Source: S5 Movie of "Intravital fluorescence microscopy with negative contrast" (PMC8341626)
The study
The authors image bone marrow and lymph node in living, anaesthetised mice by two-photon microscopy. Instead of labelling cells, they inject a cell-impermeable fluorescent tracer that fills the vessels and the spaces between cells, so unlabelled cells show up as non-fluorescent shapes.

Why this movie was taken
It is a long time-lapse of the bone marrow, reached through the skull (calvarium), with no treatment mentioned; the mice are probably wild-type C57BL/6. The tracer is a fluorescent dextran (10 or 70 kDa) given intravenously; which dye was used here is not stated. There is one grayscale panel, apparently with inverted contrast as elsewhere in the paper: cells look bright, and tracer-filled space (between cells or in vessels) looks dark. Nothing is labelled in the frames, and cell types are not marked. It is a single plane from a 3D time-lapse, 1 z-stack per minute for 104 minutes in total (104 frames). Field 150 x 150 µm, no scale bar or clock.

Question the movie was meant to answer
What do the unlabelled cells in the marrow do over this period, where in the field, and does the image contrast change with time?

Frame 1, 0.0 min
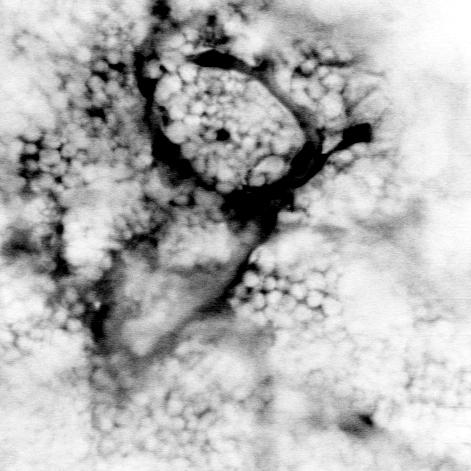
The calvarial marrow is a blood-forming tissue in which densely packed haematopoietic cells are threaded by sinusoids, thin-walled vessels whose leaky endothelium lets plasma solutes into the interstitium and mature cells out into the blood. The injected dextran cannot enter cells by crossing intact membranes, so it traces plasma and intercellular fluid, and unlabelled cells stand out by excluding it. The time-lapse asks which of these cells move, where, and whether the tracer keeps outlining them as it leaks, clears or is endocytosed.

At the start, tracer-rich channels, probably sinusoids, loop around an island of marrow about 45 µm across and join below it. Tracer has also reached the interstitium: thin seams separate rounded cells roughly 5–7 µm wide, in the range of lymphoid, erythroid and myeloid cells, though shape alone cannot identify them. A larger cell sits at the island's lower edge. The small tracer-filled spot inside the island could be a capillary in cross-section, a fluid pocket or a phagocyte that has taken up dextran. Below the junction, a hazy area with a tracer-rich margin may be a wide sinusoid with blood cells blurred by flow. Toward the periphery the seams fade, so cells there are poorly resolved; bone, depth or low tracer could explain this. One frame cannot show motility.

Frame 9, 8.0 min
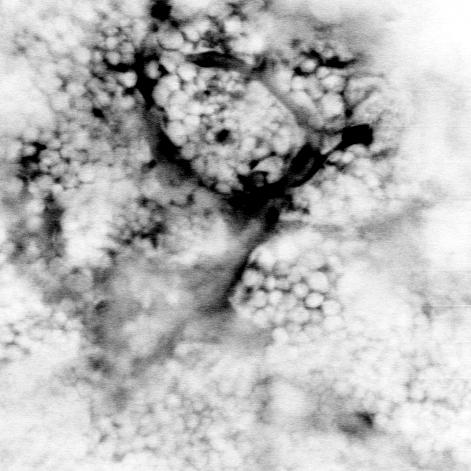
The marrow parenchyma holds its architecture while the contents of the lower-left channel keep rearranging. Beside the hazy area, this channel is rich in tracer over the first minute. From about 3 min, rounded, partly blurred bodies and greyer patches take up much of it, with tracer pockets shifting from minute to minute. Probably blood cells are passing through or lodging in a sluggish sinusoid and displacing labelled plasma, which supports the earlier sinusoid reading. At 5 min one rounded cell stands out in plasma on the lumen side of the packed cluster and is gone a minute later, probably a blood cell that paused there. One stack per minute is too slow to tell flow from crawling.

By contrast, the packed cells and most of the island stay in place, as expected of cells confined by their neighbours. The island's tracer-filled spot also persists, so a fleeting fluid pocket is less likely. At the island's lower edge, the large cell's outline changes from about 4 min and tracer now lies beside it. Cell patterns hold across the field, so this is probably local movement rather than a depth shift. The vessel edges look slightly paler, too little to establish leakage or clearance.

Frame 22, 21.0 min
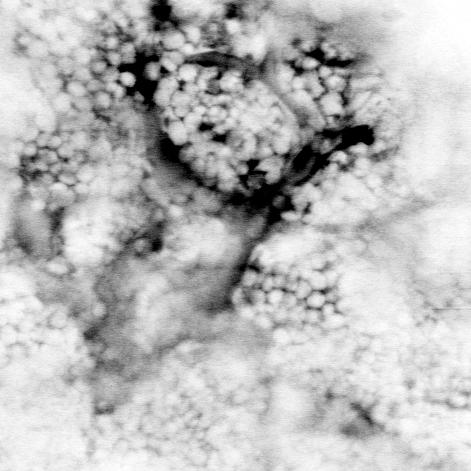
The channel contents keep turning over while the surrounding parenchyma rearranges more slowly. In the lower-left channel, a tracer-rich plasma pocket is prominent at 10 min, shifts and fades by 14 min, then reappears by 16 min. Its left-hand branch also fills and then pales, consistent with uneven, sluggish sinusoidal flow. A small rounded cell appears at the channel's left margin at 16 min and by 21 min has moved only about 3 µm while the plasma around it changes. It is probably held at the endothelium and creeping along it, perhaps a leukocyte.

The continuous plasma band that ran along the island's upper-left edge is interrupted by cells by about 14 min, so that stretch is no longer plasma-filled. Above the lower-left channel, branching seams merge by 14–17 min into one pocket around a rounded cell, suggesting that cells are shifting and reshaping the fluid space, or that a small vessel branch is filling.

Inside the island, the single tracer spot becomes two irregular pockets between cells. This weakens the capillary reading and makes a reshaped interstitial pocket more plausible than I suggested. The cluster beside the lower vessel stays packed, its seams still clearly outlined.

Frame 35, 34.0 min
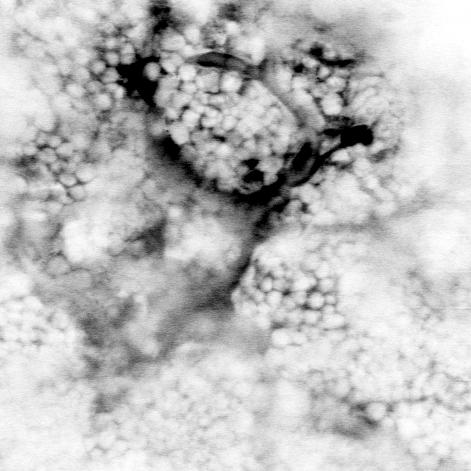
The sinusoid contents keep exchanging, while most marrow cells shift by about a cell width or less. The left-hand branch darkens with tracer, pales at 25 min, partly refills and is pale again by 30–34 min, as expected if packed blood cells alternate with plasma. The pocket above the lower-left channel also pales at 25 min, but in that same minute plasma fills the lower vessel beside the packed cluster. Cell patterns elsewhere hold, so blood redistributed between branches fits better than a depth shift. At 30–32 min rounded bodies stand out in this lower plasma pool at the cluster's wall, then are no longer distinct, probably blood cells pausing.

The small rounded cell I thought was held at the endothelium moves a further 4 µm into the channel by 25 min, then stays within about 1–2 µm to 34 min while the plasma around it repeatedly turns over. Slow, interrupted crawling on a surface fits better than drift with the blood.

In the parenchyma, the rounded cell in the pocket becomes less distinct, and the island's two central gaps shrink to one small one, supporting the reading of interstitial space remodelled by neighbouring cells. The main vessels remain strongly tracer-filled.

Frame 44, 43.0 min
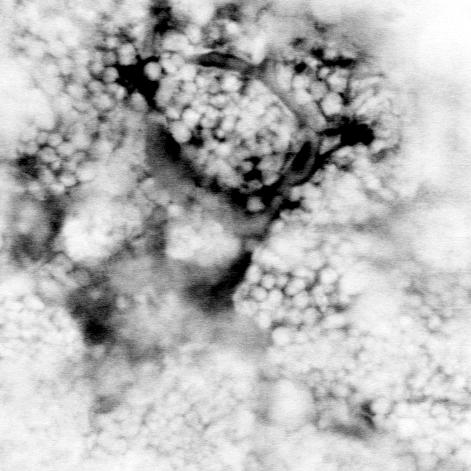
The sinusoid keeps alternating between plasma and cell-filled blood, while at least one cell is retained inside it. In the lower-left channel, the plasma pocket strengthens from 35 to 40 min, breaks up by 42 min and returns by 43 min, yet the small rounded cell beside it moves only about 3.5 µm, mostly between 37 and 42 min. Followed every minute since 16 min, it has covered about 10 µm in 27 min, in short moves separated by pauses. Plasma around it turns over far faster, so it is more probably attached to endothelium and crawling than drifting, perhaps a leukocyte. The branch above also fills, holds a rounded cell at 38 min, then pales.

Below the island, an elongated body lies in the tracer-rich vessel at 39 min and a rounded cell about 5 µm wide is clear there by 42–43 min. It may be entering from the marrow or arriving in blood; its passage across the wall is not visible. The island's cell pattern stays constant over these minutes, so a depth shift is an unlikely explanation.

At the far left, tracer gathers around a rounded mass from 38 min, perhaps another sinusoidal branch filling. Cells in the cluster beside the lower vessel remain well outlined, so contrast persists.

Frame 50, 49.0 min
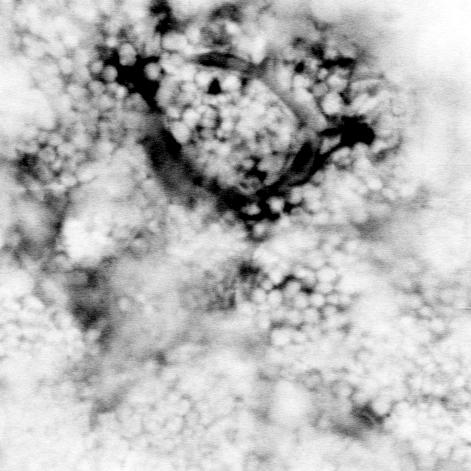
The sinusoid junction below the island is becoming crowded with cells, and blood in the lower vessel probably stalls briefly. One rounded cell stood out at the junction at 43 min; from 47 min several sit in the tracer, and tissue-like texture replaces the hazy link below. The lower vessel's plasma pocket thins at 44–45 min, refills by 46–48 min, then breaks within one minute into a streaky, mottled patch at 49 min. Blood cells that have slowed enough to be partly resolved would explain this, and the crowded junction may impede flow, though one frame cannot show a lasting blockage. The vessel along the island's lower-left edge becomes more tracer-rich, as if plasma were redistributing.

The small crawling cell in the lower-left channel is still there at 49 min, faint and within about 1 µm of its place at 43 min. In the small branch above that channel, plasma fills at 44–45 min around a rounded cell, then pales.

Inside the upper island, a new intercellular pocket opens by 48 min and enlarges by 49 min, suggesting neighbouring cells moved apart. Seams in the lower cluster also rearrange, most at 44 and 46 min, while patterns elsewhere hold, so those cells probably moved locally. Contrast elsewhere persists.

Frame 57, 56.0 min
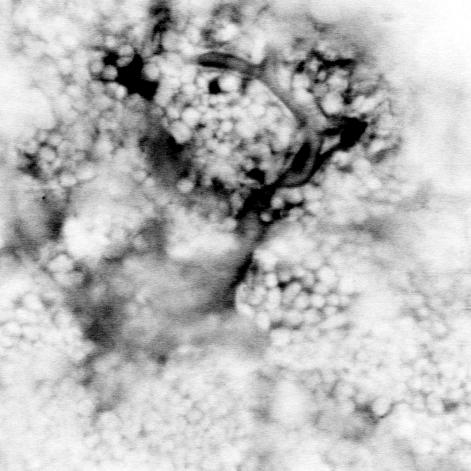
Blood flow through the lower sinusoid probably recovers, so the crowding I described at its junction looks like a transient slowdown rather than a lasting blockage. The streaky patch of partly resolved cells is gone by 50 min, replaced by a smooth haze, as expected when blood cells move too fast to be resolved. From 52 min the link to the junction reappears, and by 55–56 min it is a continuous grey channel. Tracer concentrates along its wall beside the packed cluster, perhaps a cell-poor plasma layer.

Upstream or downstream (direction is not resolvable), the vessel along the island's lower-left edge is plasma-rich at 52 min, then pales. By 55–56 min rounded cells occupy the stretch nearest the junction, so cell-rich blood probably shifted there, though a small depth change could contribute. In the branch above the lower-left channel, two rounded cells stand out at 52 min and are no longer distinct by 54 min, suggesting brief passage.

The upper island's new pocket persists, supporting a real rearrangement. The cluster stays packed and well outlined.

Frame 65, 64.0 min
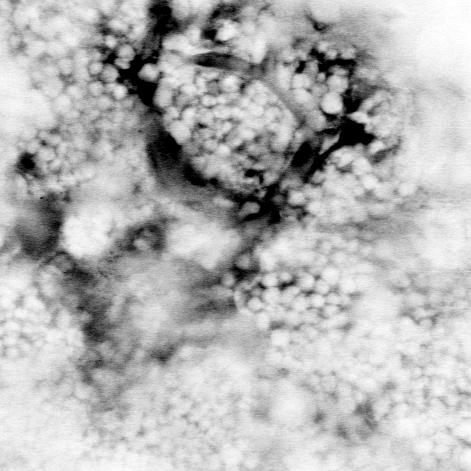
The lower sinusoid becomes cell-crowded again, so the recovery I inferred at 56 min was brief and flow here is probably intermittent. Its plasma layer beside the packed cluster stays continuous to about 58 min. A rounded cell then stands out at the cluster's vessel-facing edge by 59–61 min, and by 63–64 min cells and small tracer pockets break up the layer and the link to the junction. They may be slowed blood cells or marrow cells pushing into the vessel, but no wall crossing is visible. At the junction, the cell arrangement keeps changing, while the vessel along the island's lower-left edge becomes plasma-rich by 63–64 min.

In the small branch above the lower-left channel, tracer rings a small rounded cell that remains at 61–64 min. A rounded cell has been seen in this spot repeatedly since about 14 min, though gaps leave it open whether it is the same one; retention at the endothelium is probable.

The upper island's pocket closes between 60 and 61 min. Cell patterns change modestly across the whole field in that minute, so a small depth shift probably contributes, which weakens my claim of real rearrangement there. Tracer contrast persists.

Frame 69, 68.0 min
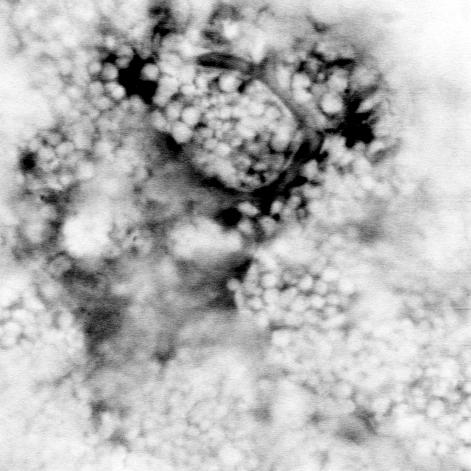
Plasma and cells swap places again around the sinusoid junction, which supports intermittent flow. Along the island's lower-left edge, the vessel is plasma-rich through 66 min, then turns grey by 67–68 min, keeping only a tracer-rich rim against the island; cell-rich blood has probably moved in. In the lower sinusoid, the plasma layer beside the packed cluster returns from 66 min, and the lower-left channel refills by 67–68 min.

At the cluster's vessel-facing edge, one cell of the crowd I noted stops being distinct by 66 min, while a small rounded one about 4 µm wide stays put as tracer fills in around it. It is probably held at the wall, whether attached from the blood or protruding from the marrow. The cell ringed by tracer in the small branch above the lower-left channel is distinct until 66 min, then not, as its plasma disappears, so its retention may have ended.

At 67–68 min the outer plasma pool to the right of the island changes shape and the island's upper-right wall sharpens. Packed cells in the island and to its left keep their pattern, so this is probably a local rearrangement rather than a depth shift across the field. Tracer contrast persists.

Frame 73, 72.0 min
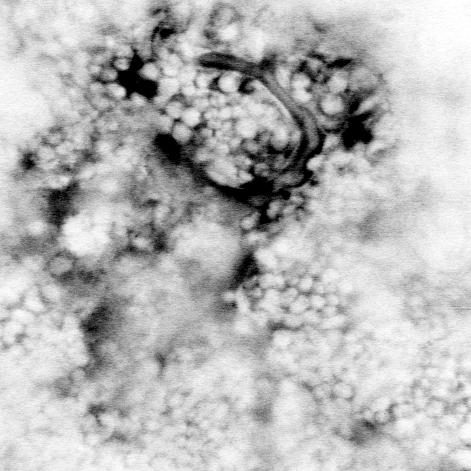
Plasma is redistributed along the sinusoid around the island while the marrow cells mostly keep their positions. Along the island's lower-left edge, the upper end of the vessel becomes tracer-rich by 69–70 min. By 71 min tracer pools at the junction and rings a rounded cell there, and by 72 min it forms a nearly continuous margin beneath the island. Meanwhile the lower-left channel pales and narrows to a plasma strip, again fitting unevenly distributed cell-rich blood.

The thin lower wall of the island, distinct at 68 min, is hard to trace at 69–71 min, when tracer gaps inside the island approach the vessel. The endothelium could be locally open, but tilting out of plane is as likely.

At 72 min the upper-right vessel sharpens into a continuous channel with tracer-rich margins and a grey core, perhaps plasma around flowing cells. Cell patterns in the island and packed cluster change too, so a depth shift is likely. The small cell held at the cluster's edge persists to 71 min; its later blurring need not mean detachment.

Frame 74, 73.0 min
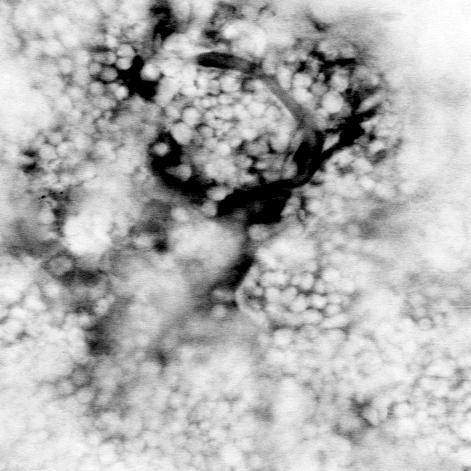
Plasma now fills the sinusoid junction, and the right-hand tracer pool joins it through a broad channel, so these two spaces are probably one branching vessel. Much of the change since 72 min is the plane returning: packed cells to the left of the island and above the pool again resemble those at 71 min, before the brief depth shift. The junction does not return to its 71-min state, however; cells and grey patches there have given way to plasma, so it was probably cleared within about two minutes. The packed cluster's edge also differs from 71 min, suggesting local rearrangement.

In the vessel along the island's lower-left edge, a rounded cell about 5 µm wide and a tapered one stand out sharply in plasma. Such clear outlines suggest slow or held cells, perhaps leukocytes; the taper could reflect crawling or deformation by flow, but one frame cannot show movement.

Beside the packed cluster, a thin curved layer that excludes tracer, probably sinusoidal endothelium, separates the marrow cells from the lower lumen. Two rounded cells lie on its blood side. This favours blood cells over marrow cells pushing through for the crowd I described at 64 min, although their identity across frames is uncertain. Tracer contrast remains strong.

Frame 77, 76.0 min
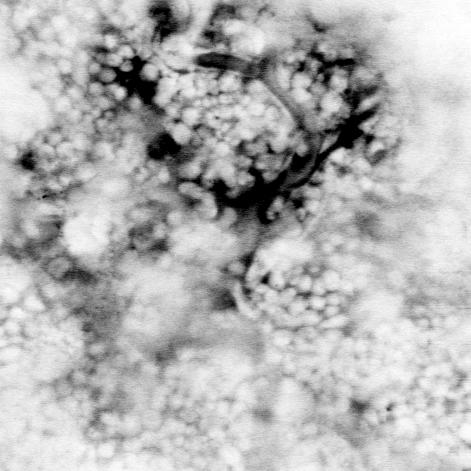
The sinusoid keeps exchanging plasma for cells, and its wall beside the packed cluster looks locally interrupted. The two rounded cells on the blood side of that wall are no longer distinct at 74 min, while smooth haze fills the lumen, consistent with faster flow. At 76 min a rounded cell about 5–6 µm wide lies there, and the thin wall appears as two offset pieces, the lower one angled into the lumen, with tracer gaps just inside the cluster. In the same minute a sharply outlined round cell appears inside the cluster beside a new tracer pocket. The island and the cells to its left change much less, so this is a local event rather than a depth shift across the field. Endothelium opening where a cell is crossing would fit; a tilted wall or an overlapping elongated cell would look similar, and no passage is visible.

Along the island's lower-left edge, plasma persists to 75 min, then cells interrupt it. The sharply outlined round and tapered cells are not recognisable by 75 min, so any holding was brief. A curved profile about 15 µm long appears at 76 min, perhaps a deformed leukocyte or adjoining blood cells. The junction's plasma filling was also brief: cells intrude by 74 min, before plasma partly returns. Tracer contrast persists.

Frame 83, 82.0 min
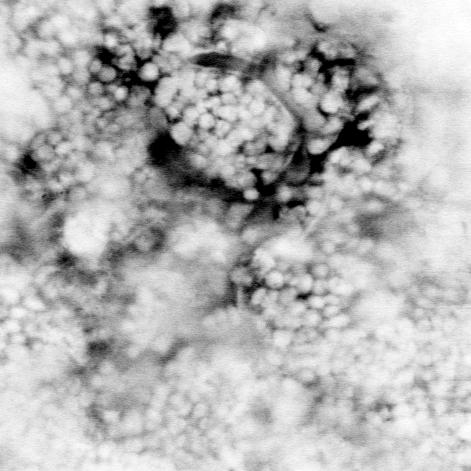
The sinusoid along the island's lower-left edge passes from cell-crowded to plasma-rich, probably another shift in how red cells and plasma divide between branches. The curved profile I noted is gone at 77 min. Rounded cells crowd this stretch at 77–78 min, then plasma fills its upper end and the junction at 79 min. By 81–82 min a plasma layer lines the island and grades into smooth grey, as expected beside moving blood.

At the interrupted wall beside the packed cluster, a body projects into the lumen at 78 min and is branched at 79 min. At 80–81 min a sharply outlined cell, 4–5 µm wide, sits in the gap just inside the wall line. By 82 min it is gone from there, a greyer rounded body lies on the lumen side about 1–3 µm away, and tracer fills the gap behind it. A cell may have moved from marrow into blood here, the best candidate for a crossing so far, but identity is uncertain and a folded wall or depth change at the gap could mimic it.

Left of the lower sinusoid, tracer forms a ring about 10–11 µm across around a rounded core. It lies exactly where I saw a rounded cell in the small branch, so it is probably that branch's lumen holding a cell. Most marrow cells remain packed, and tracer contrast persists.

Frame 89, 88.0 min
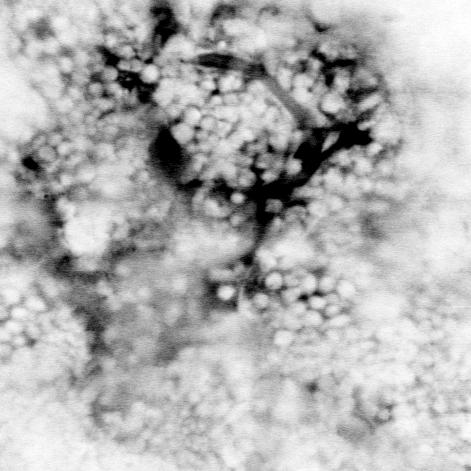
Plasma gathers at the sinusoid junction while cells accumulate beside it, consistent with intermittent flow that sorts blood unevenly between branches. The junction's link to the right-hand pool becomes broadly tracer-filled by 86 min. Along the island's lower-left edge, the plasma layer breaks up near the junction from 85 min, and by 87–88 min several rounded cells sit there while the upper end stays plasma-rich. The downward link fills at 83 min, pales, then reopens by 88 min.

In the lower sinusoid, smooth haze gives way to faint rounded bodies at 86 min, then to a sharply outlined cell about 5–6 µm wide at 87–88 min. Probably the same cell, it shifts only about 3 µm between those frames, suggesting slowed blood or a leukocyte at the wall.

Above the spike-like piece of wall, the gap stays open to tracer throughout, so plasma and the space around the nearest cluster cells look continuous in this plane. The spike itself persists, so it is probably a fixed endothelial or perivascular structure rather than a passing cell. The tracer ring farther left changes its filling and blurs, now favouring a small vessel. At the island's right wall a grey vessel appears while cells to the left of the island hold their pattern, so flow or a local shift fits. Contrast persists.

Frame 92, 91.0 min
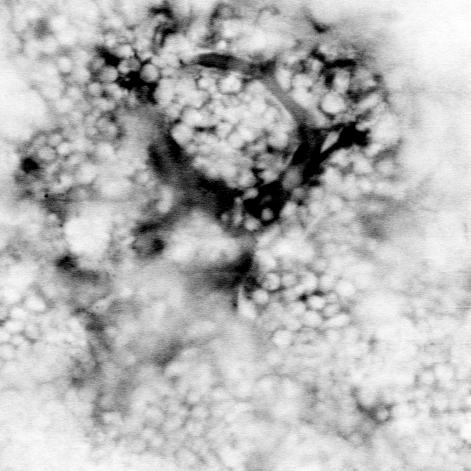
Blood along the island's lower-left edge probably shifts from slow and cell-crowded to faster flow, while cells collect at the junction. Separate rounded cells stand out in plasma there at 89 min. The upper end turns to smooth grey at 90 min, and by 91 min a streaky, tracer-rich channel runs continuously to the junction, as expected when moving blood cells blur. Several small, sharply outlined cells, about 4 µm wide, and an elongated one sit at the junction's lower side at 91 min, so they are probably slowed or held in a sheltered pocket.

In the lower sinusoid, the outlined cell is only a faint body near its old place at 89–90 min and is gone by 91 min, so any wall retention was brief. A plasma plume forms beside the spike-like structure, which stays in place, while the link to the junction is interrupted and the lower-left channel pales.

The ring farther left regains its tracer margin near a branch of the grey channel, supporting a small vessel. The island's cell pattern changes clearly at 89–91 min while cells to its left and right hold still. Island cells are therefore probably rearranging locally, more than in the first 48 min, although local tilting of the tissue could add. Contrast persists.

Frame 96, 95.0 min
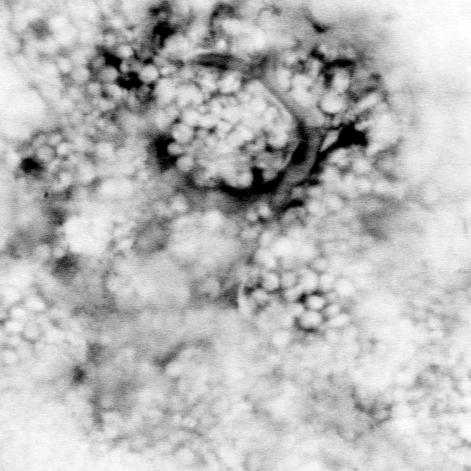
Plasma and flowing cells now seem to separate into lanes along the sinusoid beneath the island. The junction fills with plasma by 93 min, joining the right-hand pool, while the small cells I thought were sheltered at its lower side are rearranged, so few if any were firmly held. By 95 min a plasma layer hugs the island's lower edge beside a smooth grey core that continues up the right-hand branch, as expected when blood cells stream past a cell-poor layer.

In the lower sinusoid, the plume lasts to 94 min and its link to the junction reopens, but both are lost at 95 min, when a smooth-edged pale mass about 25 µm across occupies part of the former haze. Packed blood cells filling the lumen fit best, because the mass replaces plasma while cells to the island's left and right barely change, so a depth shift across the field is unlikely. A large cell such as a megakaryocyte remains possible from one frame. This resembles the brief cell-rich episode at 49 min.

The island's cells keep rearranging. The curved wall beside the cluster persists, supporting a fixed structure. Tracer contrast persists.

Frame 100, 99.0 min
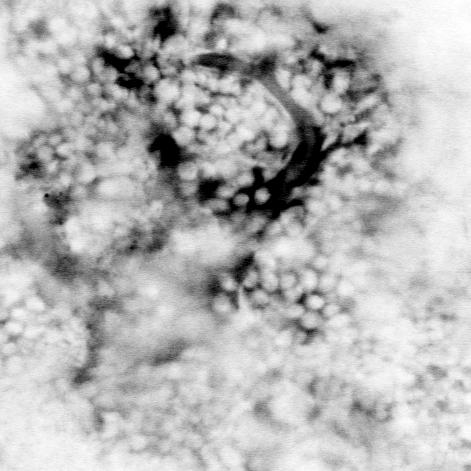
Blood cells slow or lodge in the plasma at the sinusoid junction, while blood in the right-hand branch probably keeps streaming. That branch holds its smooth grey core between tracer-rich margins throughout, so the lanes I inferred at 95 min are sustained. Beneath the island, the even plasma layer breaks up: tracer spreads across the junction by 97 min, and two rounded cells about 5 µm wide stand out there at 98–99 min. If they are the same two, one barely moves and the other shifts about 4 µm, far slower than free flow. They may be leukocytes at the wall or cells caught in a slow side of the junction.

At 98–99 min an elongated body appears in the outer plasma pool and then lies across the narrow side channel joining it to this stream, probably a cell or cells entering the channel.

The link to the lower sinusoid reopens as a thin strip at 97 min, widens at 98 min and is partly interrupted by 99 min, when rounded cells lie on the lumen side of the spike-like wall. The 25-µm pale mass gives way to haze by 98–99 min, supporting transient packing of blood cells over a resident megakaryocyte. The packed cluster stays in place, and contrast persists.

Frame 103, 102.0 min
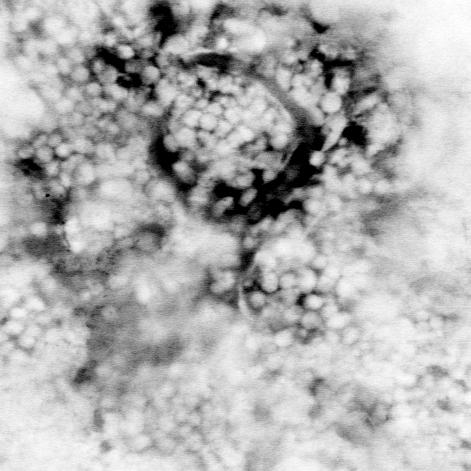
A cell seems to push from a narrow side channel toward the right-hand stream, while cells at the junction are replaced. The body I saw entering the side channel forms a mass that blocks it at 100 min. At 101–102 min a rounded end about 5 µm wide protrudes into the stream's plasma from the mouth of the channel. It could be a blood cell squeezing through, or a marrow cell entering the vessel; the wall is not resolved. The right-hand stream narrows and its core becomes less distinct by 102 min. Cells to the left of the island hold their pattern, so a depth shift is not needed to explain this.

At the junction, the two rounded cells I thought might be lodged can no longer be followed by 100 min, and plasma fills most of it by 101 min, so any retention was brief. At 102 min two oval, tilted cells about 5–6 µm long stand out there, perhaps leukocytes or red cells deformed by flow. Plasma also extends down the island's lower-left edge, becoming a nearly continuous margin around rounded cells by 102 min.

Beside the packed cluster, the thin wall can be traced upward from the spike at 100 and 102 min, supporting sinusoidal endothelium seen edge-on. The ring farther left regains its tracer margin, again fitting a small vessel. Contrast persists.

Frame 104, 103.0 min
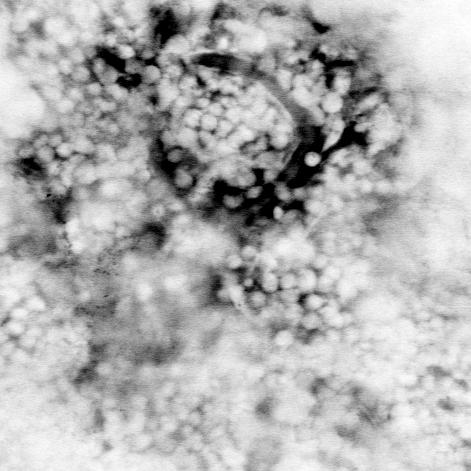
The rounded body that protruded from the side channel is now a separate round cell, about 5 µm wide, ringed by plasma in the right-hand stream, and the channel behind it has reopened to the outer pool. It moved only about 1 µm since 102 min, so it appears to have been released into the stream and then held or slowed at the mouth. Passage of a blood cell through a tight branch is probable; entry from the marrow (intravasation) would look similar and is not excluded.

Cells also remain slow or lodged at the junction. The two oval cells seen at 102 min probably shift together by about 3 µm and look rounder, far slower than free flow if they are the same pair. A small bright cell appears beside them, and two rounded cells stand out in plasma along the island's lower-left edge.

The link to the lower sinusoid loses its tracer strip, with two rounded cells nearby. A thicker, elongated body lies where the spike-like wall was, perhaps a cell against the endothelium or the wall tilted out of plane; no crossing is visible.

Over the movie, sinusoid contents turned over repeatedly while most marrow cells stayed packed, although island cells rearranged more in the second half. The main plasma spaces stayed strongly contrasted to the end.

